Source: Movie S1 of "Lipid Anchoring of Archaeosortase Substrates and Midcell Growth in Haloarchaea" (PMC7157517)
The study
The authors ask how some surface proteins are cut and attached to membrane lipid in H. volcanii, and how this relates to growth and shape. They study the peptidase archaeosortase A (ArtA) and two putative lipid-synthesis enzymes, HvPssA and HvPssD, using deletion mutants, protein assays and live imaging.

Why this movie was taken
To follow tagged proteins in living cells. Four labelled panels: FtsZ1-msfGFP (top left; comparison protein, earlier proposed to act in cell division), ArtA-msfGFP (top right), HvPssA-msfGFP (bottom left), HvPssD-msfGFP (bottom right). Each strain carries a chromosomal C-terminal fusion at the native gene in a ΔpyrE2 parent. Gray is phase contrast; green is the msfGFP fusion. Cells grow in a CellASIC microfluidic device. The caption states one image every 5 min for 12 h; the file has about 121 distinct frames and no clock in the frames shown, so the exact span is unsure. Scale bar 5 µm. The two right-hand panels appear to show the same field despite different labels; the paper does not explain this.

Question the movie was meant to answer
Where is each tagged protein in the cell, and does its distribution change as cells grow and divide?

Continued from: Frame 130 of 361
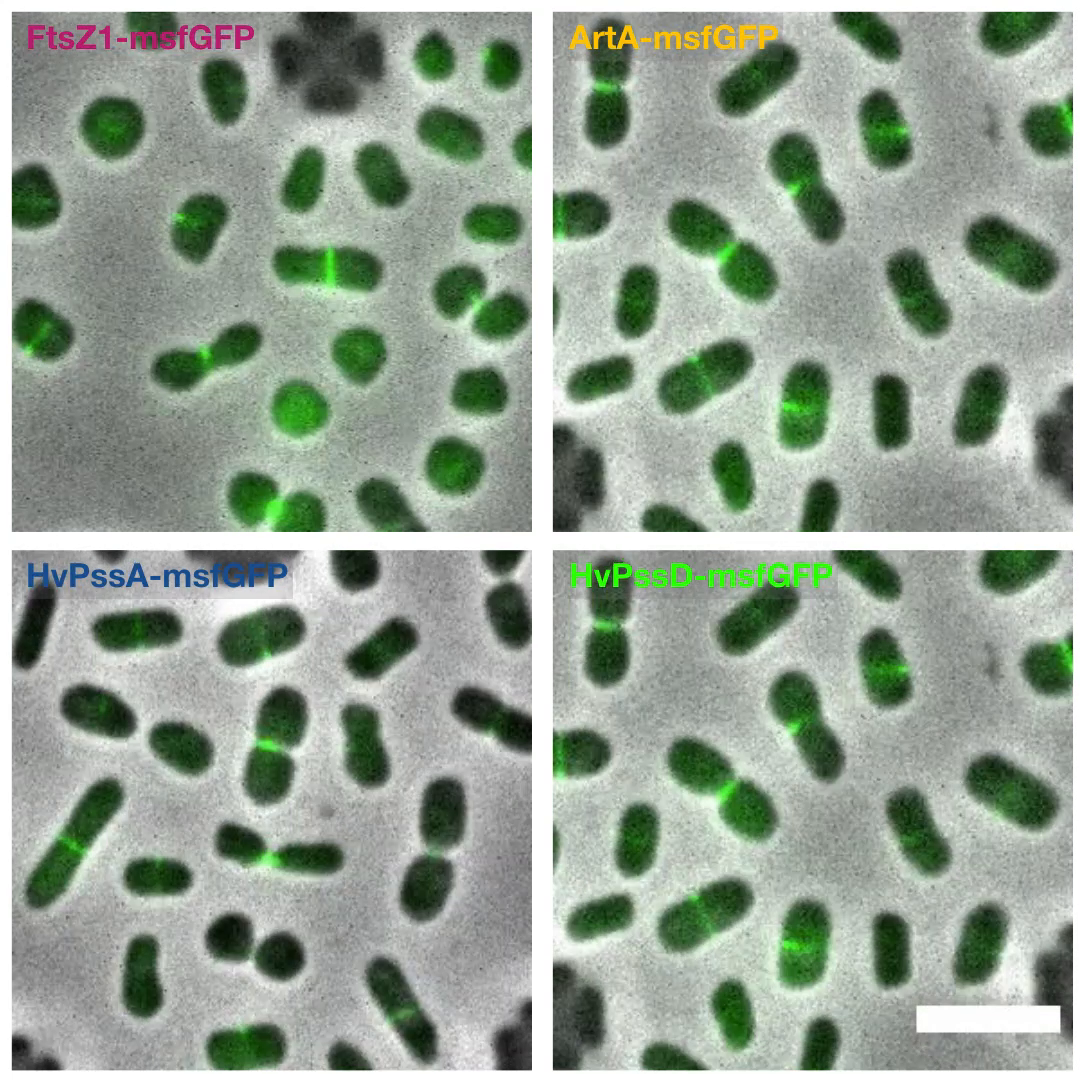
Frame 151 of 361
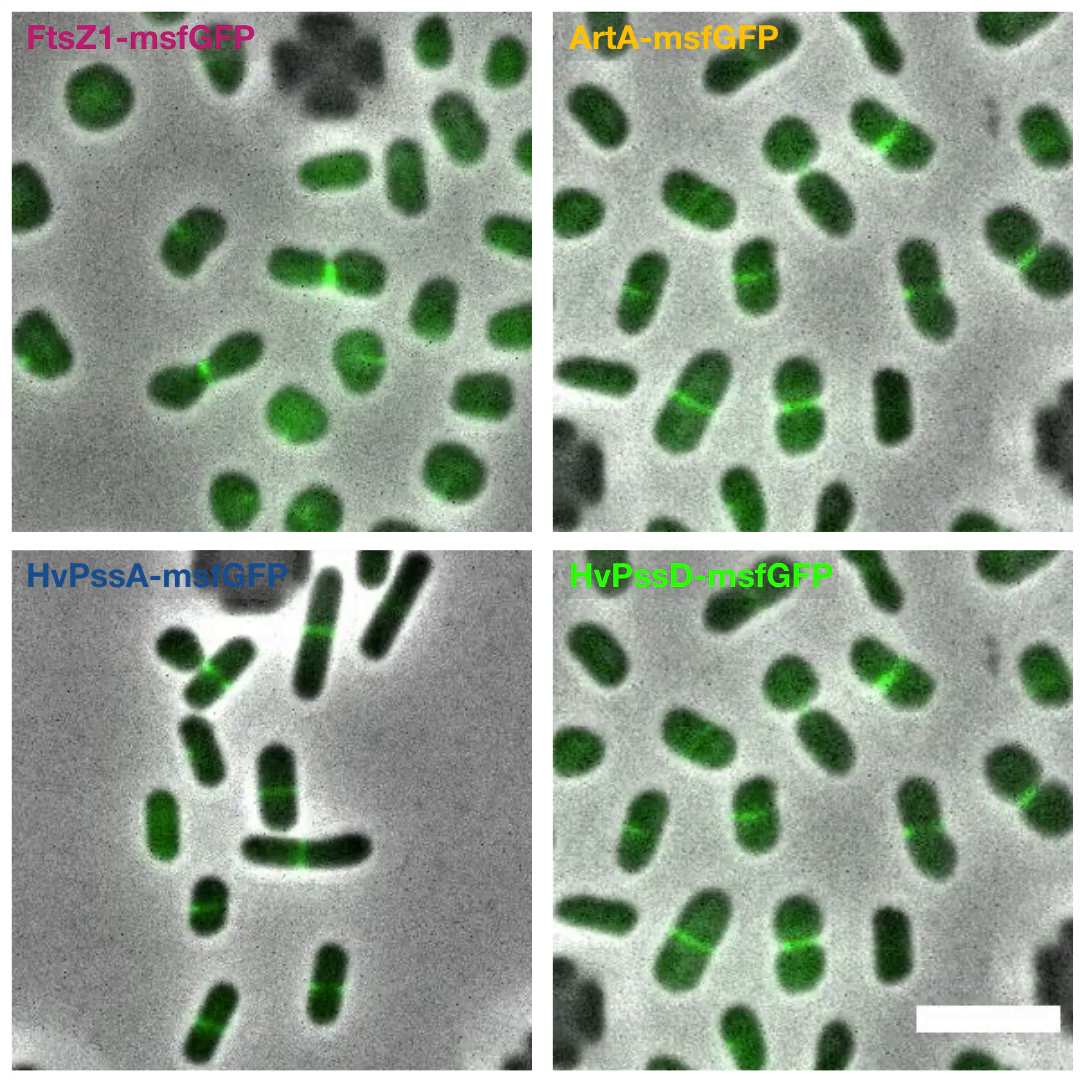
Cells that waited with a band now commit to division. The brightly banded FtsZ1 rod pinches from about 1.1 to 0.6 µm, crowding FtsZ1 at its neck. In the HvPssA strain, the brightest long rod finally narrows to a spot and separates. This is the cell that glowed evenly at the start and has held its band for about 30 acquisitions, some 2.5 h, so band assembly is probably separate from the trigger for constriction. A plump HvPssA neighbour also pinches at its band.

In the right-hand strain, one large rod that looked diffuse is banded and deeply cut by the end, about six acquisitions later. After another division there, one daughter regains a clear crossband while its sister shows only a fainter one. FtsZ1 disperses from both touching pairs as they part, and a round FtsZ1 cell builds a partial band from one edge. In the stalled FtsZ1 pair, neck signal falls to about half and then recovers without any change in neck width, though focus could contribute.

The HvPssA cells have also become shorter and plumper, from about 1.2 to 1.5-1.7 µm wide. That fits the known density-dependent shift from rods to disks (PMC12240190), though crowding in the chamber could contribute. The final HvPssA image returns to the opening field: its slim, sparse rods are the starting cells shown again after about 4 h of footage, not a response or new evidence.

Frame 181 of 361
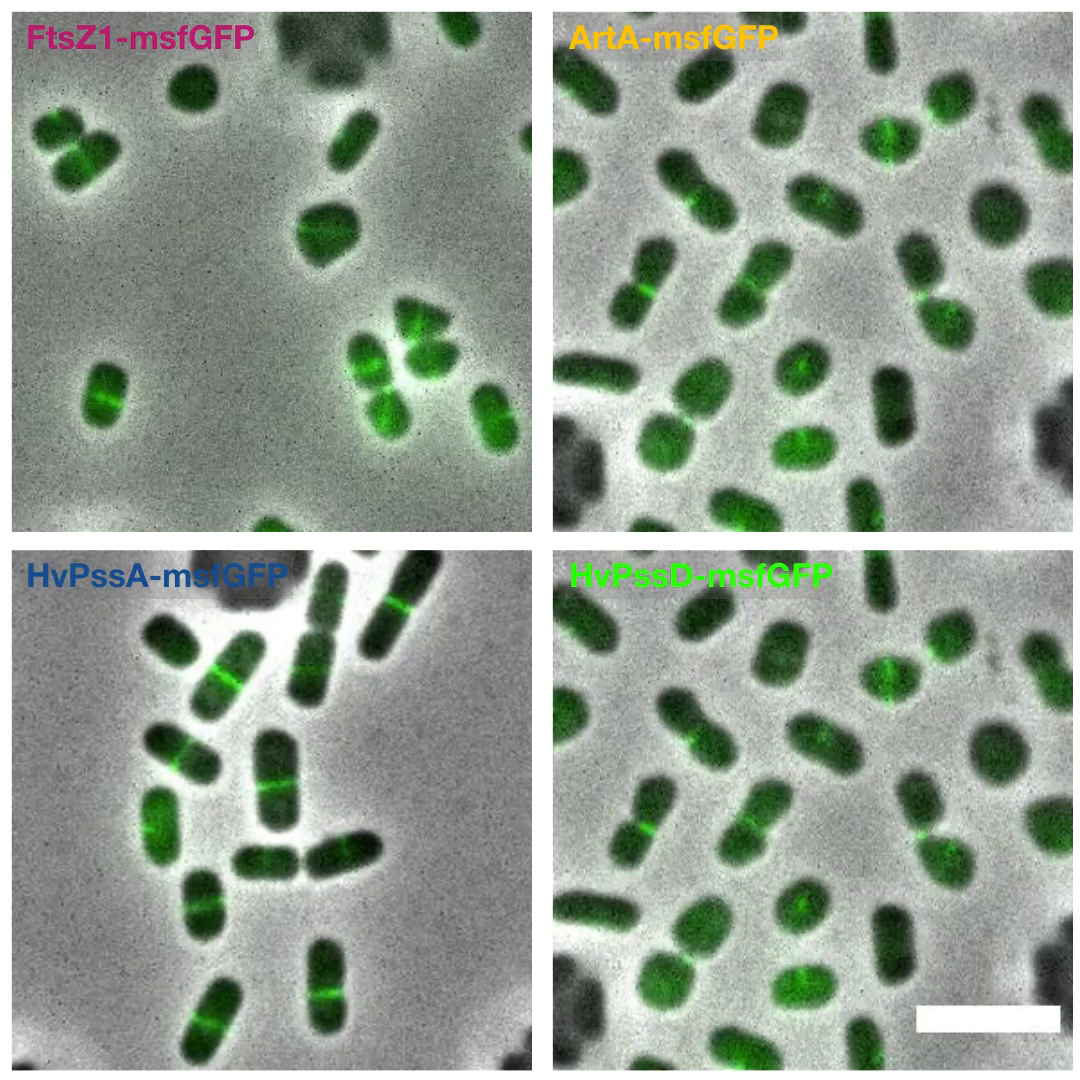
The stalled FtsZ1 pair starts constricting again. After about 95 min with its neck near 0.7 µm, the neck closes within about three acquisitions. FtsZ1 brightens at the neck as narrowing resumes, leaves as it closes, and the cells part about two acquisitions later. What had been missing was therefore probably the drive for constriction, not the last cut; renewed FtsZ1 accumulation may have helped, but cause is not shown.

The bright FtsZ1 rod also divides. One daughter's new band runs roughly parallel to the old plane, so perpendicular succession is not a rule, and it disperses within a few acquisitions, again showing reversible assembly. In the right-hand strain, a bright neck spot gives way within about two acquisitions to a strong crossband in one daughter, while its sister stays diffuse. Released ring protein is probably reused, often unequally.

The HvPssA panel is replaying its opening images, so its dividing rods and re-banded daughters are those already seen. They do not add cells, although they show again that quick re-banding is not confined to FtsZ1. The last FtsZ1 image likewise returns to the opening field after about 5 h of footage, so its sparse, wedge-shaped cells are the starting population.

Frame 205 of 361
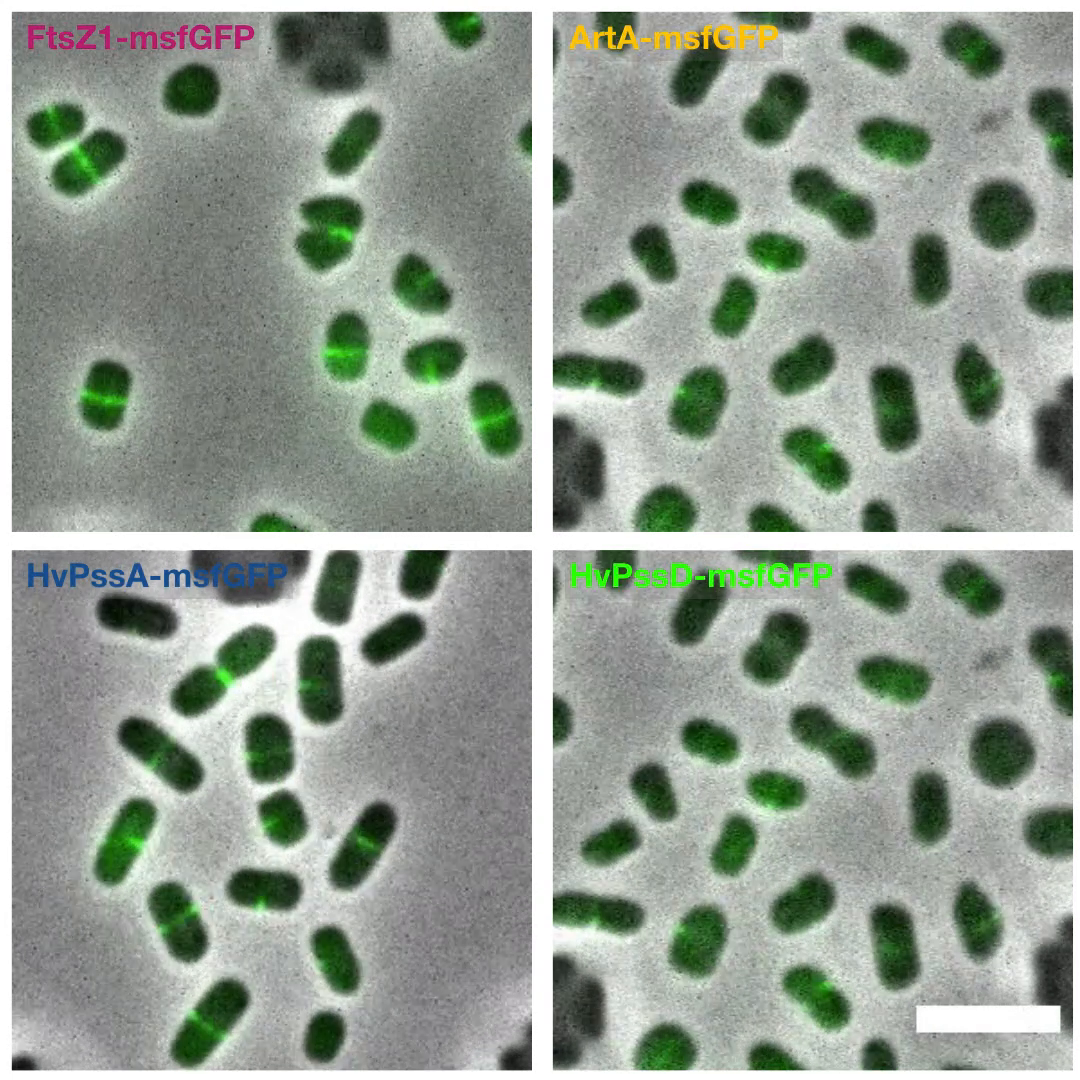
In the right-hand strain, divisions continue under weaker labelling. Several pairs separate and most daughters are diffuse or patchy, while a short, brightly banded newborn loses its band uncut. Two cells form waists with little or no visible band. Strong accumulation of this fusion is therefore not always seen at constriction, but mean cell signal is by now about a third below its earlier level, so bleaching, less protein or focus could hide a thin ring. These cells are also more rounded than the slim rods of the start.

FtsZ1 and HvPssA are replaying images already seen and add no new cells. The replayed FtsZ1 plate cuts in mainly from one side, opening a deep notch within about two acquisitions while FtsZ1 stays concentrated across the uncut part. Beside it, one newborn keeps a strong FtsZ1 band throughout while its departing sister is diffuse, so early bands are not always short-lived. In the HvPssA replay, a rod holds its bright band unpinched for most of the interval, then necks deeply in about one acquisition; another cuts off-centre, and its unequal daughters soon carry a faint band and a patch. The evenly glowing HvPssA cell turns its patch into a full crossband. Band persistence and the moment of cutting again vary from cell to cell.

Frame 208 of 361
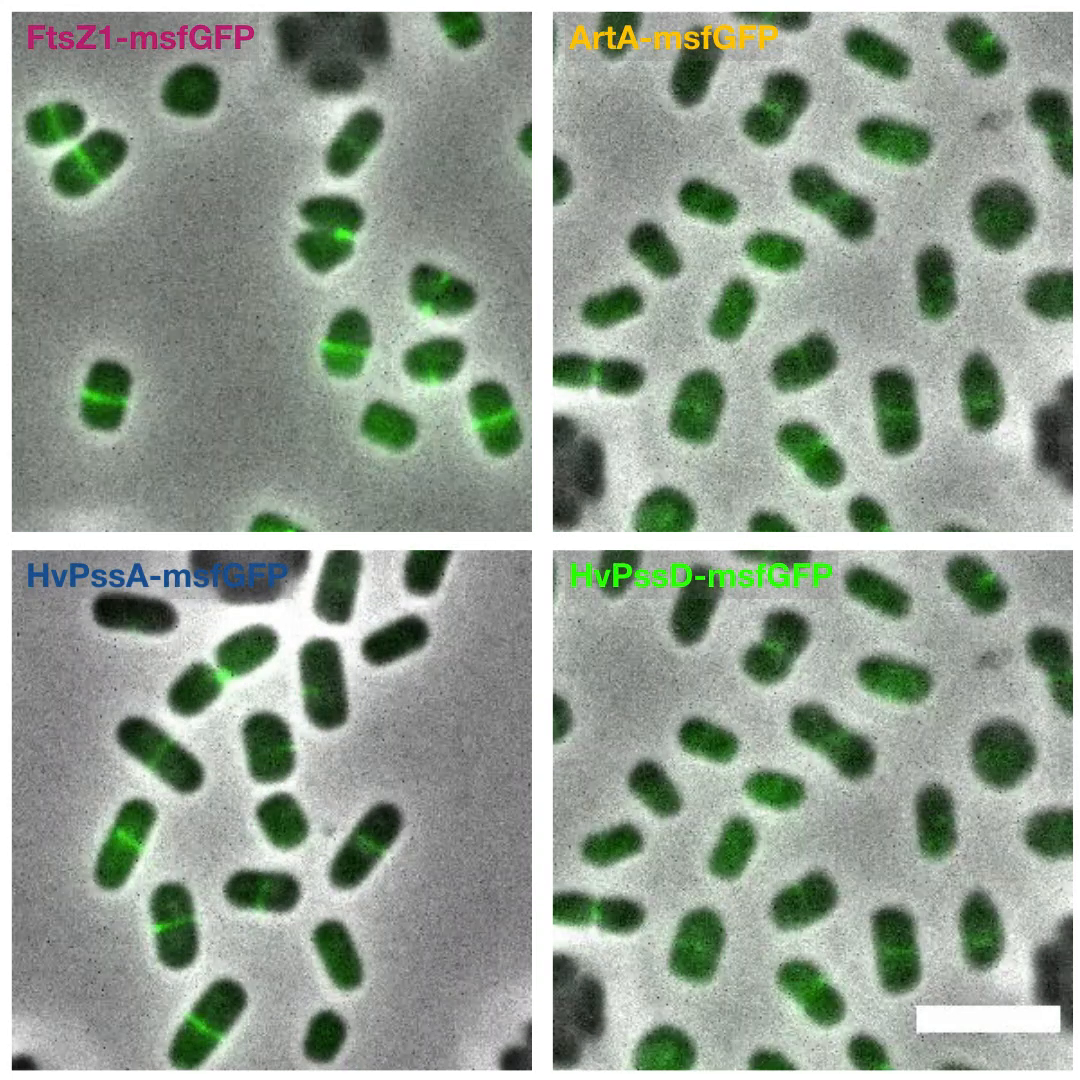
In the right-hand strain, the only panels still showing new images, weakly labelled cells keep constricting. Within about one acquisition, one waisted cell that seemed to lack a band shows clearer signal across its waist, and the other shows a faint patch. This weakens my suggestion that these cells constrict without the fusion; focus or low signal probably hid it, although late recruitment is possible. A rod with a faint band deepens its neck and its signal sharpens there, while an unpinched rod gains a broad crossband.

The replayed FtsZ1 plate nearly finishes its lopsided cut. The notch deepens from the same side, and FtsZ1 is crowded into a short bright spot at the far edge, so the assembly probably keeps shrinking with the remaining bridge even when the membrane closes unequally.

The replayed HvPssA dims at the neck of a nearly separated rod, consistent with dispersal near scission, while a plump cell's crossband fades to an edge patch and its smaller neighbour turns diffuse. Brighter rods keep their bands uncut.

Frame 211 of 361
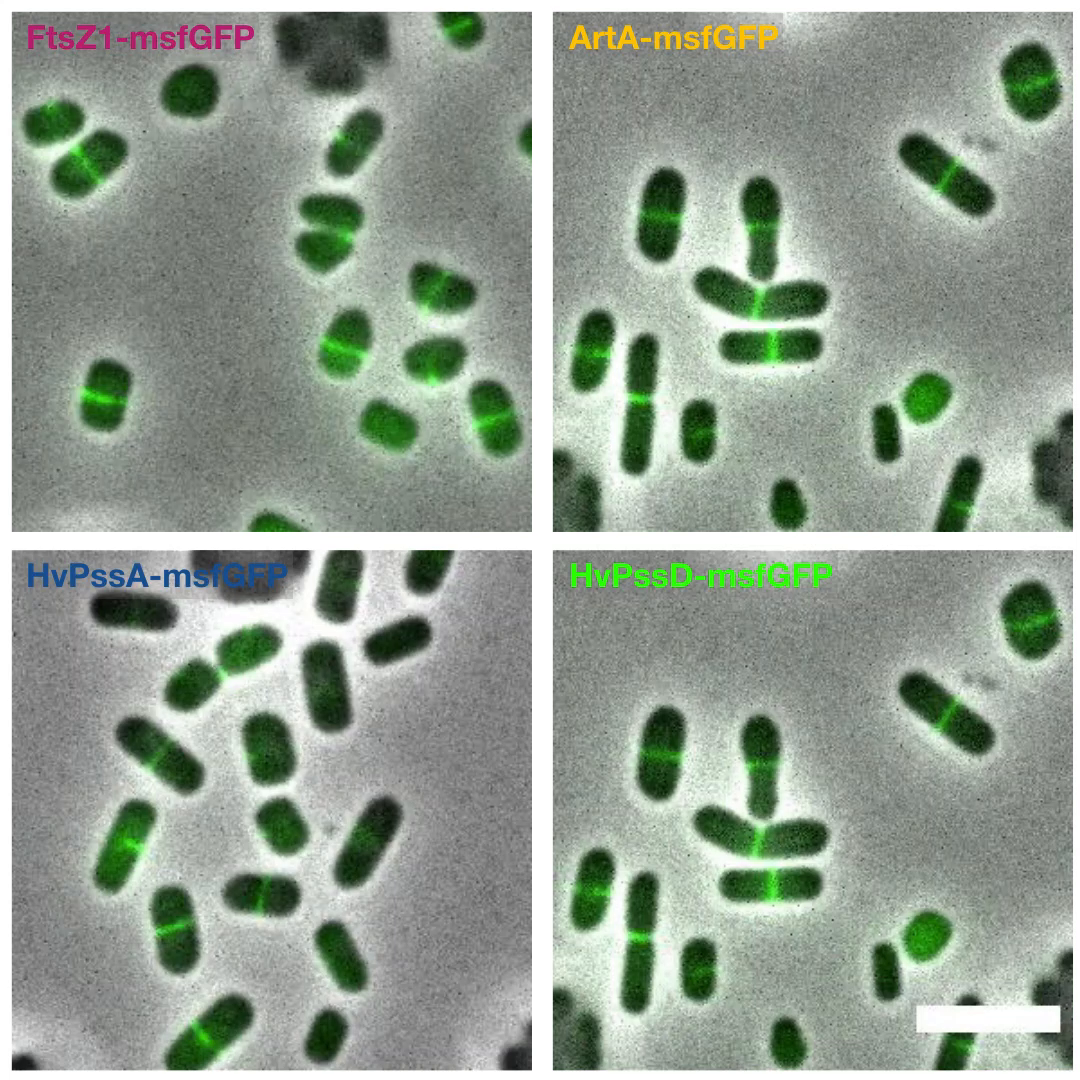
No new cells are shown. The right-hand panels have returned to their opening field after about 6 h of footage, so the slim rods with sharp crossbands are the starting population again, not a second field or a response. All four panels are now on a second pass.

In the replayed FtsZ1 panel, the protein leaves the lopsided division site as the last bridge closes: the spot crowded at the far edge of the plate has dimmed, and the two lobes look almost separate. Ring protein therefore probably starts to disperse around scission. FtsZ1 also joins two edge patches into a crossband in a wedge-shaped cell.

Replayed HvPssA shows the same reversibility. One rod's patchy signal sharpens into a full crossband, but another rod's clear band fades without any pinching, although rolling or focus could contribute. The nearly divided pair stretches further apart with little signal left at its neck.

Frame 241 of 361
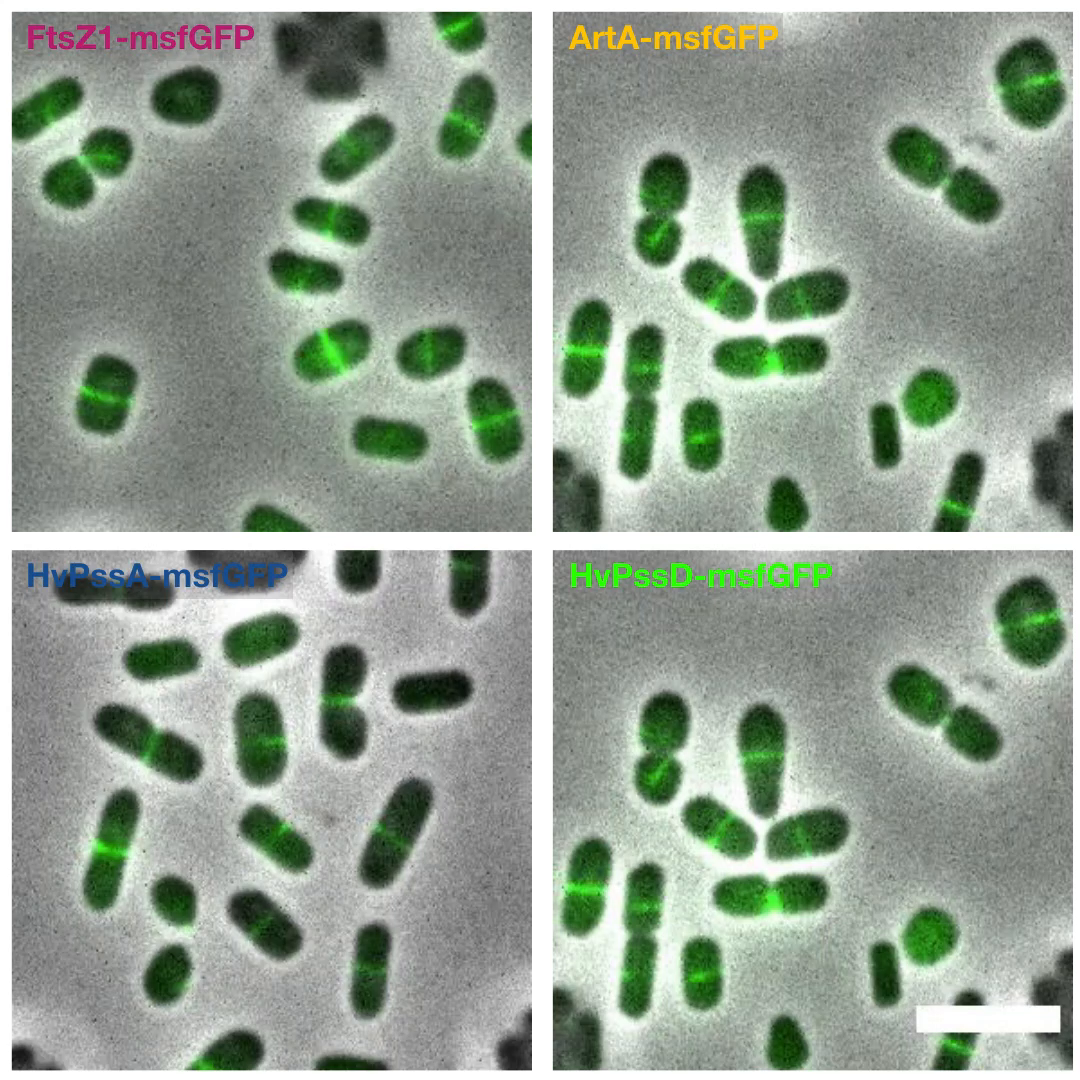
All panels are repeating earlier images, so these divisions illustrate the cycle again but do not confirm it in more cells. In the right-hand strain, five of the crossbanded rods pinch or separate within about ten acquisitions, one with the fusion still crowded into a bright spot at its neck; their bands mark where they are cut. Daughters differ: both halves of the bent rod regain crossbands, as does the smaller of another pair, while other newborns are mostly diffuse. The tapered cell keeps its band and widens without pinching.

In one HvPssA rod, signal goes from diffuse to a band, then to a deep neck. Another is cut mainly from one flank, with HvPssA held in the last bridge before separation, the same uneven closure as in the FtsZ1 plate. A shorter cell loses its band and regains only a faint one.

FtsZ1 re-forms bands in both daughters of the plate, across their long axes and roughly perpendicular to the old cut. Daughter shape therefore probably helps set the plane, while other banded FtsZ1 cells remain uncut.

